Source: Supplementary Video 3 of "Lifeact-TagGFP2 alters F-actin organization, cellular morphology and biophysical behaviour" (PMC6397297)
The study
The authors deliver Lifeact-TagGFP2, a small actin-filament-binding peptide fused to a green fluorescent protein, into cultured human bone marrow mesenchymal stem cells with an adenoviral vector (CMV promoter). They test whether the amount of probe in a cell bears on its shape, cytoskeleton and behaviour.

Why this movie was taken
It is a long-term record of living cells transduced at a multiplicity of infection (MOI, virus dose per cell) of 500; companion movies show untransduced cells and MOI 250. Two panels, apparently the same field: left, transmitted light (looks like phase contrast; not stated); right, green fluorescence from Lifeact-TagGFP2, with total brightness per cell used in the study as a measure of probe amount. Widefield imaging, 10x, one frame per hour over about 4 days (94 frames). No clock or scale bar is visible; the delay between adding virus and the first frame is not stated.

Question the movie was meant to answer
How do cells given this dose of the probe look and move over several days, and does this relate to their green signal?

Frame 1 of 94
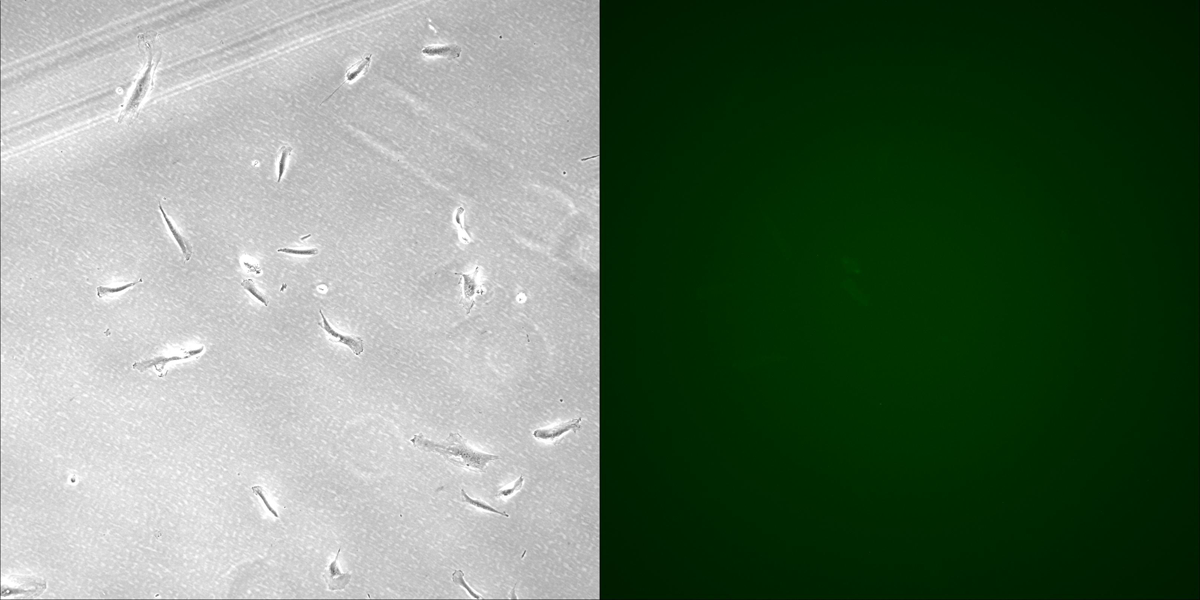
These human bone marrow mesenchymal stem cells are migratory, fibroblast-like cells that live by their actin. Branched filaments push the leading edge forward, while myosin-bearing stress fibres anchored at focal adhesions hold the spindle shape, pull on the substrate and retract the rear. Lifeact is a short peptide that binds filaments reversibly, so TagGFP2 fused to it reports where F-actin lies. In other work, Lifeact competes with cofilin and myosin for filaments in a dose-dependent way (PMC7717565), although LifeAct-GFP left the stiffness of human mesenchymal stem cells unchanged (PMC4769141). A strong CMV promoter delivered at MOI 500 could therefore turn the reporter into a perturbation, but need not. Each cell probably receives a different number of vector genomes, which makes the population a natural dose series.

At this point the cells are attached and sparse, about twenty in the field with few contacts. Most are slender and bipolar, a few are broader with several processes, and a few small, bright, rounded bodies may be loosely attached cells or debris. Two neighbouring cells near the centre rise faintly above background, and about four others are just detectable. Untransduced cells in the companion movie show no comparable signal, so this is probably early probe rather than autofluorescence. The rest have probably not yet accumulated enough fusion protein, so their present shapes serve as a low-probe baseline, though not a virus-free one.

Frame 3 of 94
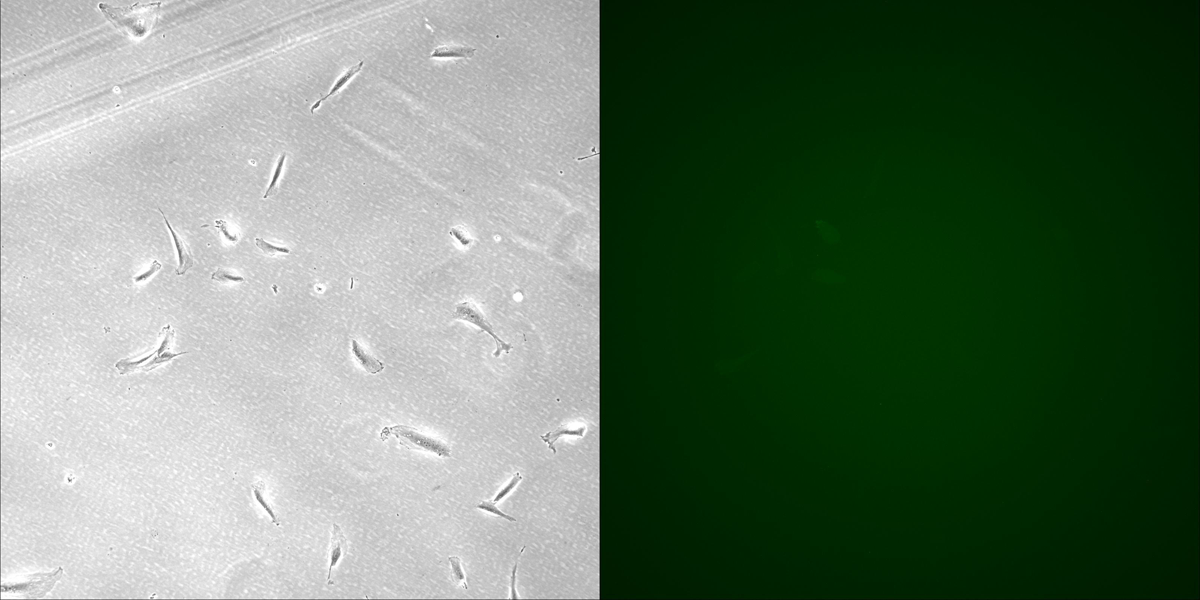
The cells are running a working migration cycle, with protrusion at one end and contraction and release at the other. The central spindle cell pulls in its long tail during the first hour, then advances broad end first. Actomyosin tension has probably broken its rear adhesions. The large cell below it travels the opposite way, shortening behind a ruffled leading tip, while a many-armed neighbour resolves into a long, polarised form. Several cells shift by about a body length in two hours, in differing directions, so no shared guidance cue is evident.

The two faintly fluorescent cells move apart and carry their signal with them. The one that was refractile has begun to flatten yet stays visible and slightly brighter, which favours early probe over an optical effect of rounding. One member of the overlapping pair to their lower left, barely detectable at the start, roughly doubles its signal, and several other cells now rise just above background. At these very low levels, probe-positive cells still spread and crawl.

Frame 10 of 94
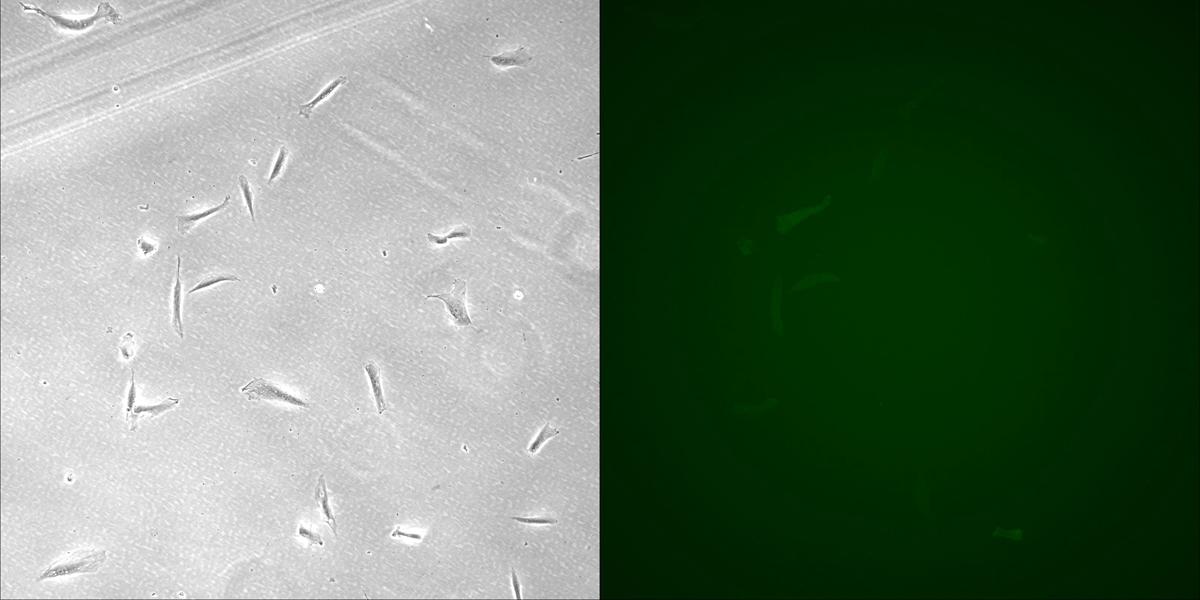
The cells are now building up Lifeact-TagGFP2, unevenly. The formerly refractile cell has spread into a wedge with a long process and brightens over successive hours to become the clearest signal. Its old neighbour stays visible, and weak probe now outlines several more cells around them, so expression explains the signal better than autofluorescence. The spread probably reflects differences in vector copies and in when transcription began.

Migration continues with and without detectable probe. The large ruffling cell, showing no clear signal, crawls steadily onward with its broad front leading. The right-hand cell first extends two competing arms, then resolves into one long axis, travels about three body lengths across the lower field and contracts into a short form. Probe becomes detectable in it during that run. Its brightest moment coincides with shortening, so thickening may concentrate the probe as well as synthesis adding more. At this still low level, no consistent link between signal and shape or movement is visible.

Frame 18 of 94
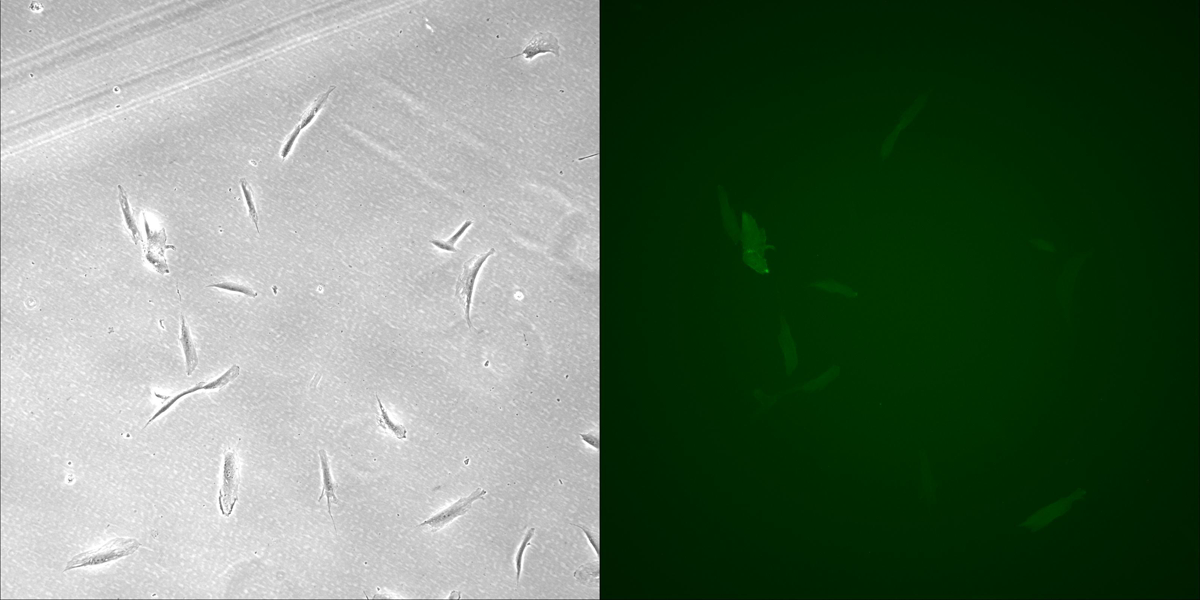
The cells keep accumulating Lifeact-TagGFP2 while their migration machinery still works. The lower right cell tests the earlier concern about thickening: it re-extends from its short form into a long spindle, yet its signal persists and looks stronger, so synthesis is probably adding probe. Weak signal also now marks the upper spindle pair more clearly.

Contacts are increasing. Those two spindles meet end to end and stay joined. The brightest cell shortens from its wedge, meets its newly spread neighbour, and is joined by a cell arriving from the top left, which rounds up on the way and then elongates. Overlap and thickness probably inflate the cluster's brightness, so it is a poor measure of dose per cell.

The ruffling cell, still without clear signal, withdraws its broad front and repolarises downward. On the right, a dumbbell-shaped body resolves into two small cells, either a division or two overlapping cells parting. Retraction and turning occur at both signal levels, so neither yet indicates probe toxicity.

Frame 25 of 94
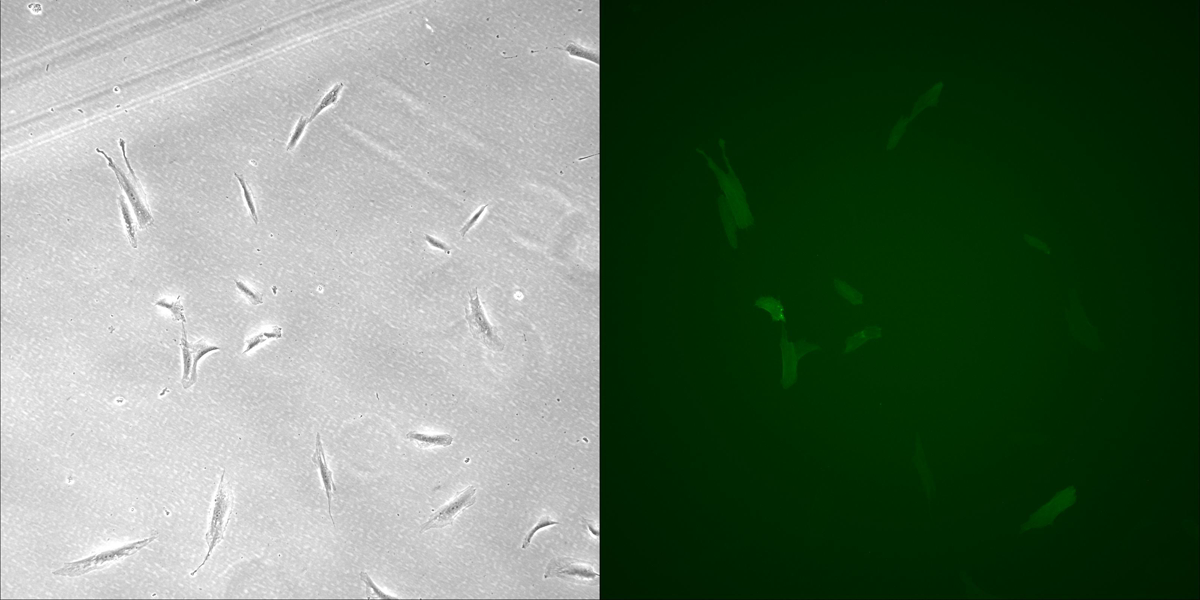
The cells are testing and breaking contacts while most signals hold or slowly rise. The bright cluster comes apart within about three hours: one member lengthens up along the neighbouring spindle and trails two thin processes, while the other crawls down and contracts against the next spindle. Apart, each looks dimmer than the cluster, until the lower one compacts and brightens again. This supports overlap and thickness inflating the earlier signal. These detectable cells can still spread, retract, turn and crawl.

Below them, the linked group shortens, ruffles and rearranges, leaving a curved cell attached to the spindle and an overlapping pair beside it. Crowding makes identities uncertain. The lower right cell has stopped travelling, and its total signal rises by about two thirds without its area shrinking, so it is accumulating probe rather than merely thickening.

Among cells without clear signal, the ruffling cell narrows to a long spindle, and another swings round and moves sideways. Of the two small right-hand cells, only one shows probe, which favours parted neighbours over daughters sharing cytoplasm. No dose effect is evident yet.

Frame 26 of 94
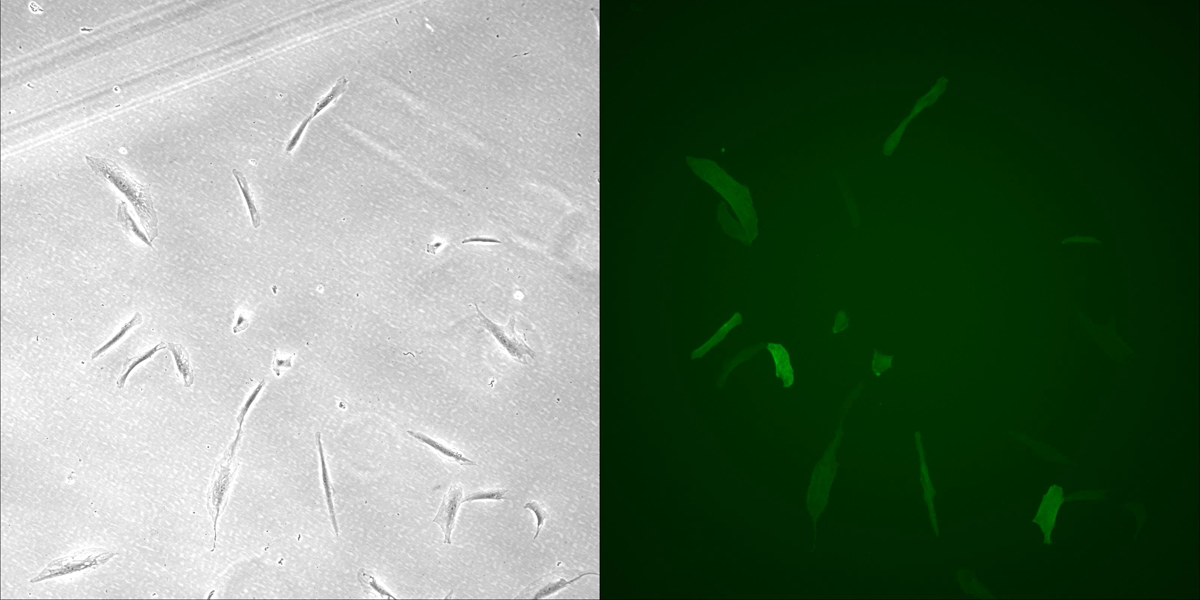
The population has changed more here than in any earlier single step, almost certainly because imaging paused for much longer than the nominal hour. The untransduced and MOI 250 recordings break at the same frame. The dish marks hold still while cells everywhere have moved, reshaped or swapped partners, so I would not read speeds from this interval or trace every cell across it.

Lifeact-TagGFP2 has meanwhile risen in many cells. The lower right cell has about twice its former total; at the rates on either side that would take roughly half a day or more. The long spindle near the bottom centre stays in place but is several times brighter, the large spindle to its left, probably the former ruffling cell, has become detectable, and the narrow cell above the centre now shows faint signal. Background differs by only about 2%, so continued synthesis is likelier than an exposure shift.

At upper left, a broad, flat labelled cell lies where the one with two thin processes was. The former linked group and its neighbours are replaced by a separate spindle, a faint curved cell and a bright crescent, now the most intensely labelled cell. Nearby, two small, compact probe-positive cells remain dimmer than the crescent, so compaction alone does not set brightness. Long cells persist with and without signal, so no dose effect on shape is evident.

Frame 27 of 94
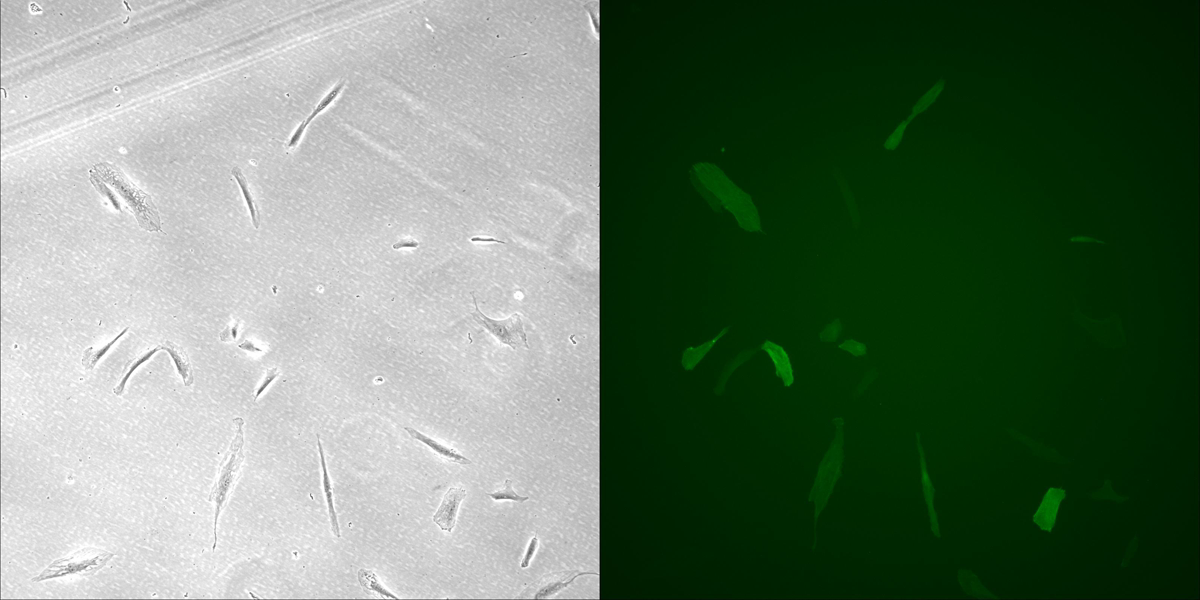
The cells are parting and repolarising while their probe levels hold nearly steady. This suggests that the last jump in signal reflected a longer gap rather than a sudden surge of synthesis. The narrow, faint cell has separated from the large spindle below it and shortened, and the brightest lower right cell has lost contact with its side neighbour. Retraction forces have probably broken these weak contacts.

The left spindle has widened its lower end into a likely leading front and drawn the other end into a thin tail. Small Lifeact-rich spots along the tail could be dense actin in a retracting process, or simply thicker cytoplasm. One compact probe-positive cell crawls up to the other as both flatten, so their contracted state was reversible.

The brightest crescent barely moves, but neither do its faint curved partner and the weakly labelled long spindle. An unlabelled small cell at upper right and a faintly labelled one at lower right both travel. One interval cannot tie stillness to dose.

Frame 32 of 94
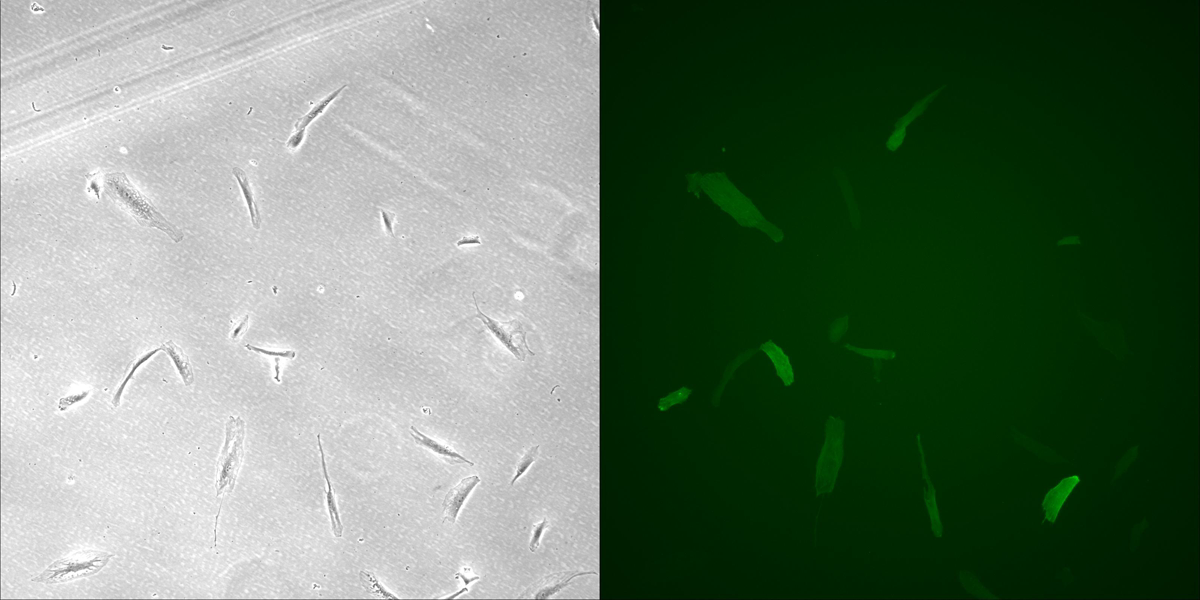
The cells keep retracting, re-extending and exchanging contacts while some of them go on accumulating probe. The left probe-positive cell collapses its tail within an hour, with one intense Lifeact spot on the margin where the tail was drawn in. It then crawls away from the curved pair as a small, ruffled body with changing bright foci, and lengthens slightly again. The spots are probably contracted or ruffling actin, though local thickness could contribute.

Near the centre, the lower of the two compact cells stretches into a slender spindle. A weakly labelled cell beneath it reaches the tip of the large spindle, reverses, and climbs to touch the slender one. This turn could be contact inhibition of locomotion, but one encounter cannot show it.

The bright crescent stays put, as does its faint partner. The lower right cell narrows and shifts only slightly, and gains about a quarter in total signal at nearly constant area, so synthesis rather than concentration brightens it. The large lower spindle gains about as much, whereas the crescent gains none: accumulation differs between cells. With another clearly labelled cell travelling, brightness still does not predict movement.

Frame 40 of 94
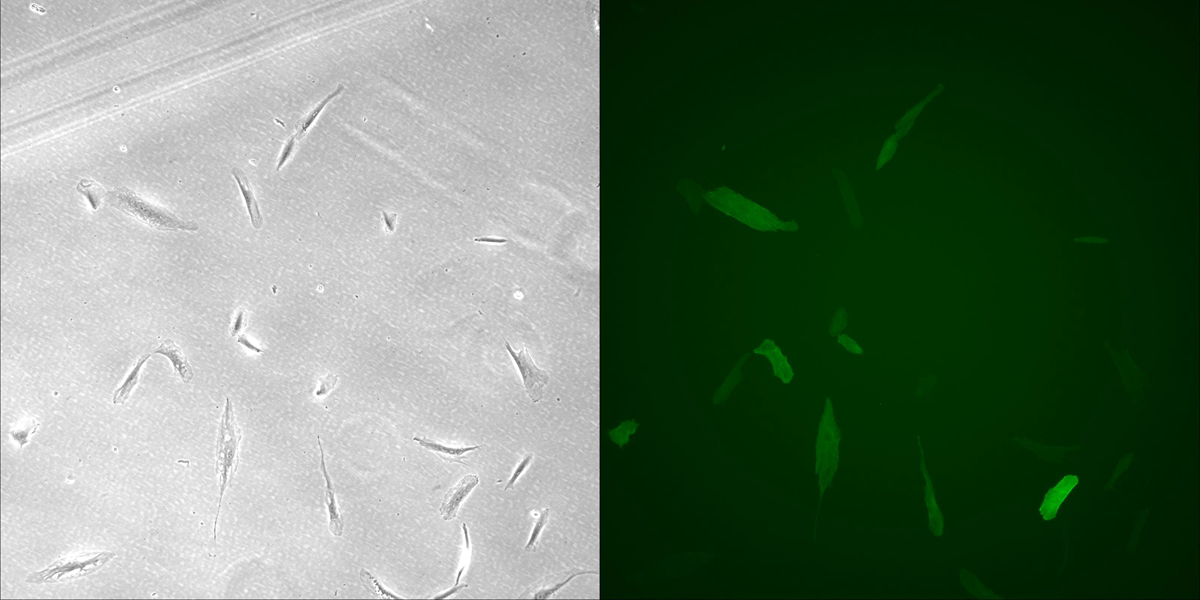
The cells keep cycling between contraction and spreading while probe accumulation diverges between them. The lower right cell and the large lower spindle each gain roughly 40% in total Lifeact-TagGFP2, whereas the crescent loses about 14%, so uniform bleaching or exposure drift cannot be the cause. The small ruffled cell on the left crawls to the edge of the field, slips almost wholly out of view for about an hour, and a cell that is probably the same one returns and spreads. Its intense foci, strongest when it was most compact, fade to a dimmer, more even signal as it flattens, which supports the idea that they were contracted or ruffling actin, or local thickness, rather than permanent aggregates.

The slender central cell shortens, gains bright ends, then swings up to touch its compact neighbour. The weakly labelled cell beside it pulls away, returns, rounds and leaves again, which modestly strengthens the case for contact inhibition. Near the bottom, a cell with almost no probe also rounds and re-elongates, so such contraction does not require high probe.

The crescent and the brightest lower right cell change outline but barely travel. Several dim, long cells also stay put, so stillness cannot yet be assigned to dose.

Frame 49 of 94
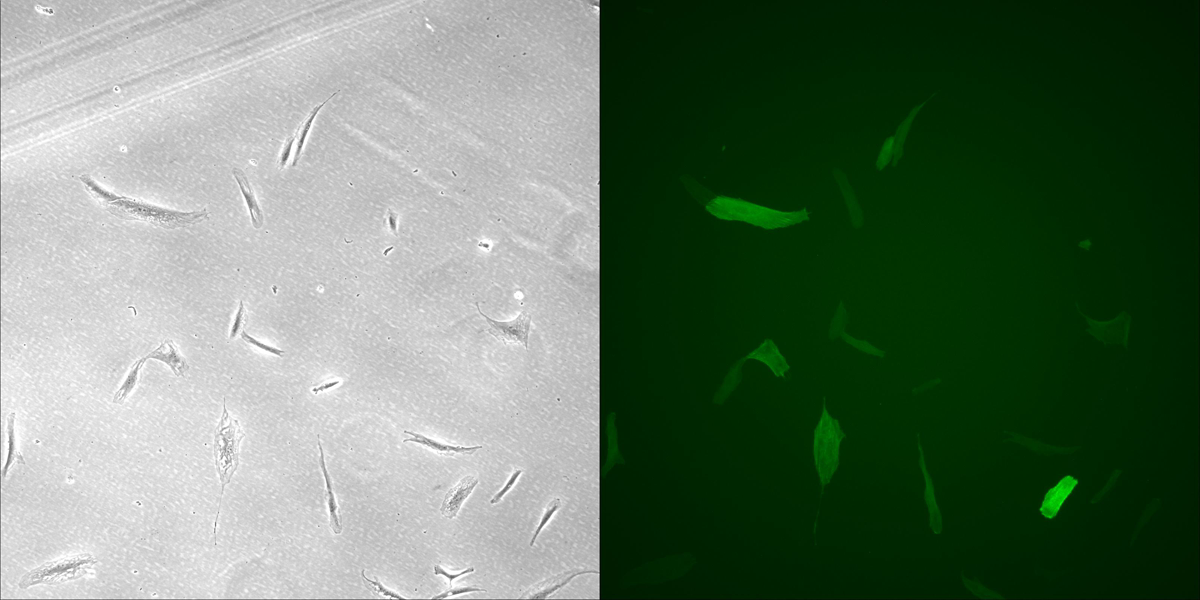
The cells keep remodelling while the most strongly labelled ones largely stay where they are and load more probe. The large, weakly labelled cell on the right switches polarity: it extends arms upward for several hours, becomes three-armed, then draws in its former lower front and spreads as a fan. New protrusions have probably outcompeted the old front before contraction released its adhesions. The weakly labelled central cell also keeps changing shape and direction almost hourly, and a barely labelled cell near the bottom shuttles up to the brightest cell and back.

The slender central cell re-extends and dims, again showing that thickness affects local brightness. The small cell at upper right contracts and becomes a brighter spot, probably for the same reason.

Thickness cannot explain the brightest lower right cell, which gains about a quarter in place with little change in area. The upper-left cell gains about 60% while swinging into a long bar, and the large lower spindle over 40% as refractile granules or vesicles fill its body, a possible sign of stress. These cells barely travel, nor does the fading crescent, but several dim spindles are equally stationary. High signal may therefore accompany low motility, without being its only explanation. The upper pair slides from end-to-end to side-by-side, so labelled cells can still rearrange.

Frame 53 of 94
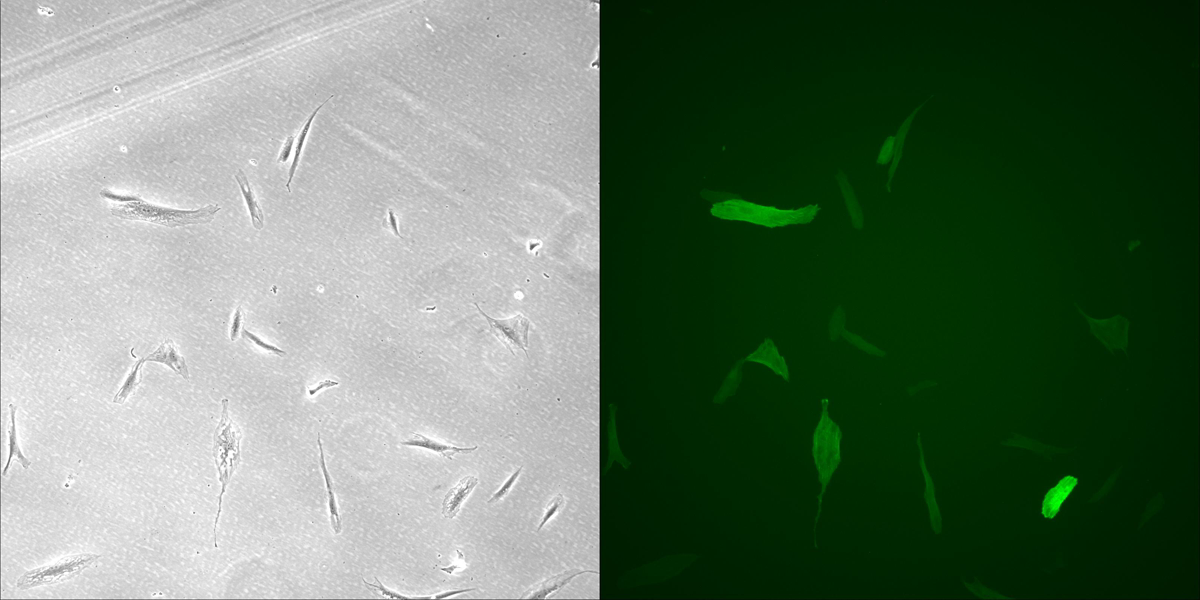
The most strongly labelled cells are still remodelling their edges and gaining probe, so their actin is not frozen, but they convert little of that activity into travel. The brightest cell draws in its corners and becomes oval on the spot. The large lower spindle keeps almost the same body width while its thin upper end swells into a small Lifeact-rich knob and its long lower tail brightens, consistent with local actin assembly while its ends hold. The bright upper-left cell edges slightly forward as its dim partner shortens its trailing process alongside it, and it gains nearly a third in total signal within four hours.

Clear net movement comes from a small, weakly labelled cell at upper right, which crawls more than its own length while turning and reshaping. The central weakly labelled cell changes form almost hourly yet ends near where it began, so active protrusion need not produce migration, even at low signal. Near the bottom, a small cell with little detectable probe collapses from branched to compact. The contrast with the brightest cells fits a dose effect, but cell size differs too, and several larger dim cells also stay put.

